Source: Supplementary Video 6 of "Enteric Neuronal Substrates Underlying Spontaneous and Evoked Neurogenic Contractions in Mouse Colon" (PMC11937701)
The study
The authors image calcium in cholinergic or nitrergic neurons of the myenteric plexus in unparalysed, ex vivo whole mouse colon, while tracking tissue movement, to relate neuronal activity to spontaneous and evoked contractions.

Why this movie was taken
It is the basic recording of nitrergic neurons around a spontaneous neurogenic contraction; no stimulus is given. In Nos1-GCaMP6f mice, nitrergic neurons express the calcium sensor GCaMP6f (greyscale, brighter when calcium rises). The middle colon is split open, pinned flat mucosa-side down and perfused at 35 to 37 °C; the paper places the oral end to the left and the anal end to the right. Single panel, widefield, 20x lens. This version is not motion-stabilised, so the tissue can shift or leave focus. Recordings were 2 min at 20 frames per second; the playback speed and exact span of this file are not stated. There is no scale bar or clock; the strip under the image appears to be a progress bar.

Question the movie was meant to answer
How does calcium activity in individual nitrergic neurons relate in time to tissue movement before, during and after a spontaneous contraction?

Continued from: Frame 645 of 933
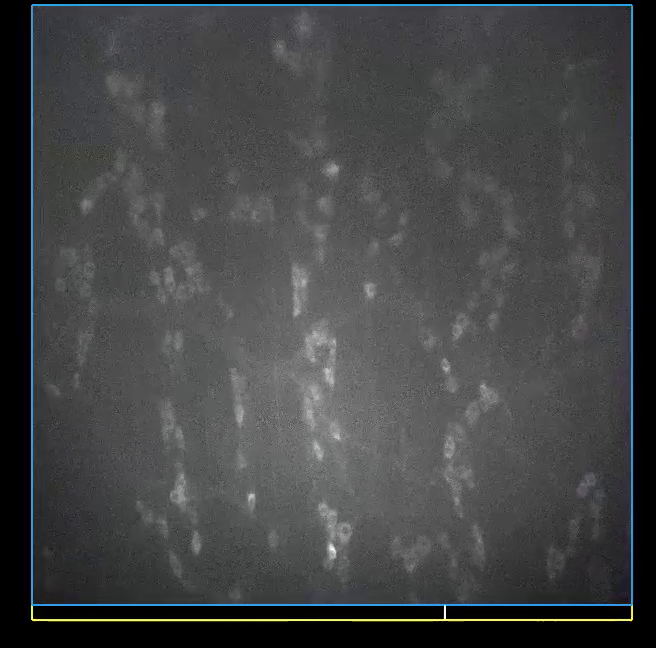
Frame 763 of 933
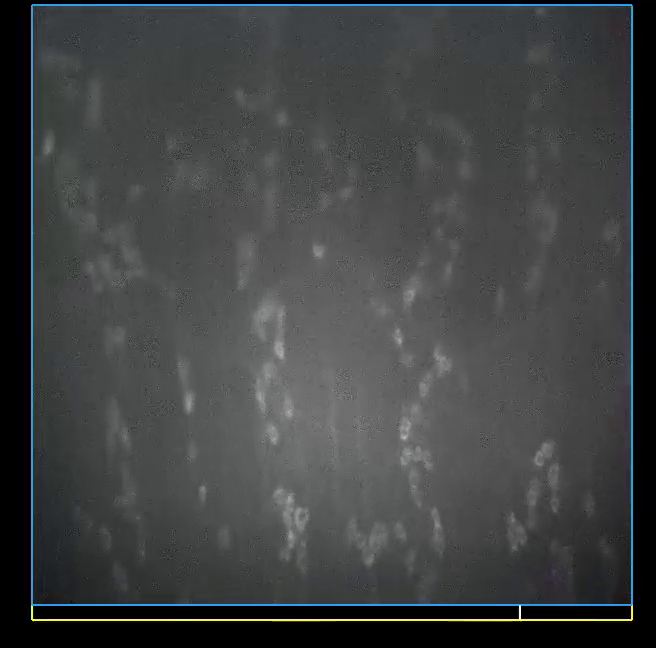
Both muscle layers now lengthen again, while the nitrergic neurons stay in sparse, individual firing. The sheet lengthens around the gut by roughly 8–11%, mostly in the upper two-thirds of several rows, and the rows spread by 3–4% along the gut. This undoes much of the earlier local shortening. The upper field blurs as it lengthens, so flattening of tilted tissue is an unlikely explanation. The sheet slides orally until late in the interval and then halts, swinging around the gut and back as it does so.

No shared nitrergic recruitment accompanies this, so local relaxation probably reflects fading excitatory drive, recoil or outside pull; inhibitory neurons beyond the field could still contribute.

The spindle neuron and the small one beside the neighbouring row, bright at the start, fade early, partly through blur. Late on, a neuron at the oral edge flares while its neighbours stay soft, so calcium probably rose. Another between the rows brightens with them, though refocusing may contribute. Dark nuclei persist in many resolved cells, as expected near rest.

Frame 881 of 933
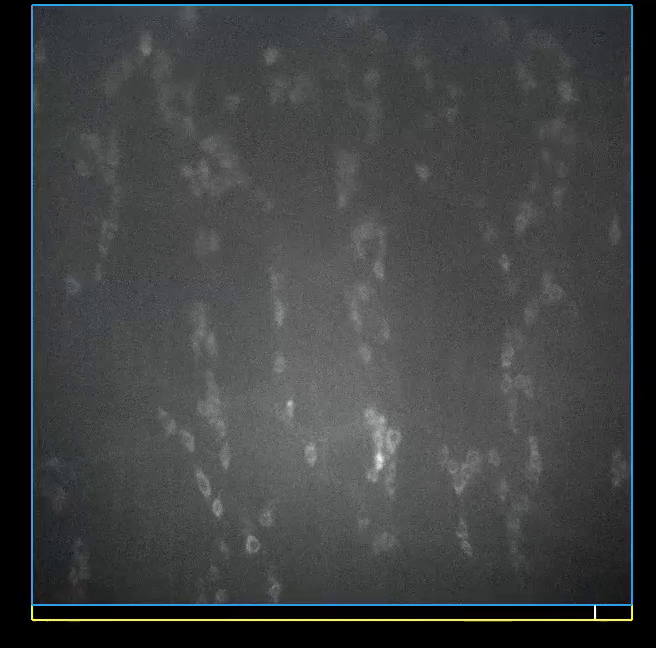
The nitrergic network stays in sparse, individual firing as both muscle layers lengthen slightly further. In the lower part of the middle row, one neuron brightens steadily, fills with signal and then begins to fade, while the cell touching it keeps a dark nucleus. That contrast makes a private burst likelier than refocusing or shared drive. A neuron at the upper end of the next oral row's bright pair flares more briefly beforehand, and one near the anal edge flashes during the middle neuron's rise. The oral-edge neuron stays brighter than its neighbours, so the flare I described there was more sustained. Neurons newly carried into view have crisp dark nuclei, consistent with low calcium.

The sheet moves anally, partly reversing its earlier oral slide, and shifts around the gut. The rows spread by roughly 4–5%, and the oral rows lengthen circumferentially by a few percent. Without renewed group recruitment, passive recoil, outside pull or fading excitation probably explains this, although tonic nitrergic inhibition could contribute.

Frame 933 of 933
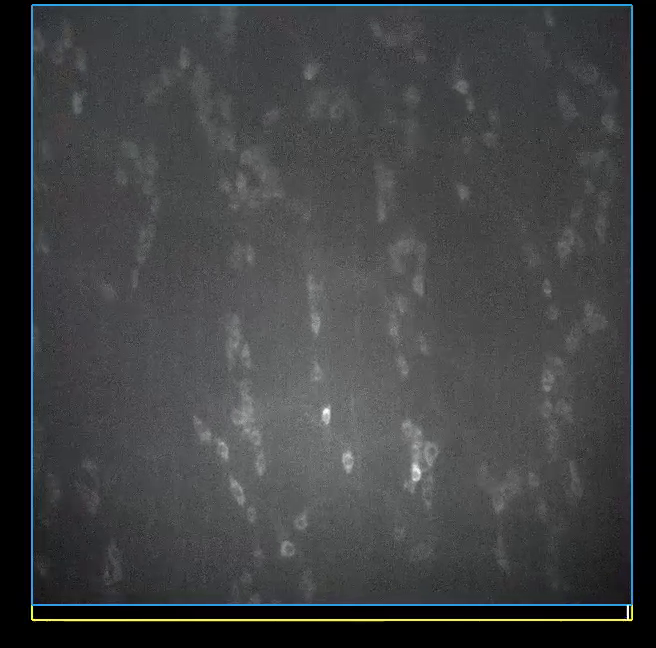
The nitrergic network ends the recording in sparse firing that passes from cell to cell, with no second shared recruitment. A neuron near the oral edge flares and fades first, and one in the upper oral ganglion brightens briefly. The upper cell of the middle strand then peaks even as the tissue blurs. Lower in that strand the small spindle fills with signal and stays bright, and the oval cell beneath it follows more weakly. These three cells burst before the contraction and fell silent through it, so their own activity is returning. The original spindle neuron regains a dark nucleus but brightens again late, so its earlier fading was not the end of its activity. Distant anal-side cells flash separately, which fits private synaptic inputs.

The sheet drifts slightly orally, then slides anally, fastest midway. Rows spread by about 1–2% while several shorten by about 2% around the gut, consistent with weak or passive deformation. Across the movie, one set of nitrergic neurons was recruited around the large displacement while a tonically active set went quiet and later recovered. The anal slide began before the clear recruitment, though blur hides its exact onset.

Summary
Nitrergic myenteric neurons lie in ganglia between the two muscle layers; GCaMP6f reports their firing indirectly. No clock is shown, so times are frame numbers. From 1 to about 267, many neurons were active, partly alone and increasingly in brief bursts shared across rows, while the sheet swayed rhythmically around the gut and crept anally. From about 281 the plexus slid anally by a quarter of the field, and at least eight of the active neurons fell silent. Other neurons switched on from about 319, near the end of that slide, and more joined by 353 as the tissue reversed at 331 and slid orally. Between 305 and 353 the rows drew several per cent closer, and from 345 to 353 the sheet narrowed by 4–5% around the gut, then lengthened until 409. Recruited neurons declined one by one; most faded by 445 and a few lasted to about 480–500. Further circular shortening followed by 527 and 645, then relengthening. Firing stayed sparse to 933, with some silenced cells active again.

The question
This movie answers the question in good part. Before the contraction (1–267), nitrergic neurons fired singly and in shared bursts without large movement. During it they did two opposite things: one set went quiet as the anal slide began and stayed dim with focus restored (329–435), apart from brief flares, while another set was strongly active from about 319, through the oral slide and local shortening. Afterwards (527–933), recruitment ended and some silenced cells resumed, despite further movement. So nitrergic neurons as a class are neither generally silenced nor generally recruited. The anal slide preceded clear recruitment, but blur at 305–325 and calcium-signal lag hide the exact onset. Only one event is shown, and local contraction is mixed with pull from outside the field.

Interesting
1. Tonically active cells that switch off and quieter cells that switch on may be different types. In nNOS-GCaMP3 mice a similar split was read as inhibitory motor neurons and interneurons [PMC4639702]. Loss of the tonic set could release muscle from nitrergic tonic inhibition, known in mouse proximal colon [PMC6416298]. The spindle neuron, bright both before and during recruitment, shows that the division is not absolute. Confidence in the split is high, in the identities low; tracking over repeated contractions with marker staining would test them.

2. Recruitment was staggered (319–353) and some cells outlasted neighbours, including a large neuron beside the spindle, dim before the event and bright to about 480. This could reflect different inputs or excitability. Confidence is moderate; fast volumetric imaging with nicotinic block, and with muscle paralysed to remove stretch, would test it.

3. Bursts shared across rows grew in size before the contraction and were not seen afterwards. They may reflect a common interneuron drive that builds toward, or is replaced by, the contraction programme. Confidence is moderate that they are real, since many cells rise together over a steady background, and low for the mechanism; simultaneous imaging of cholinergic and nitrergic neurons would test it.

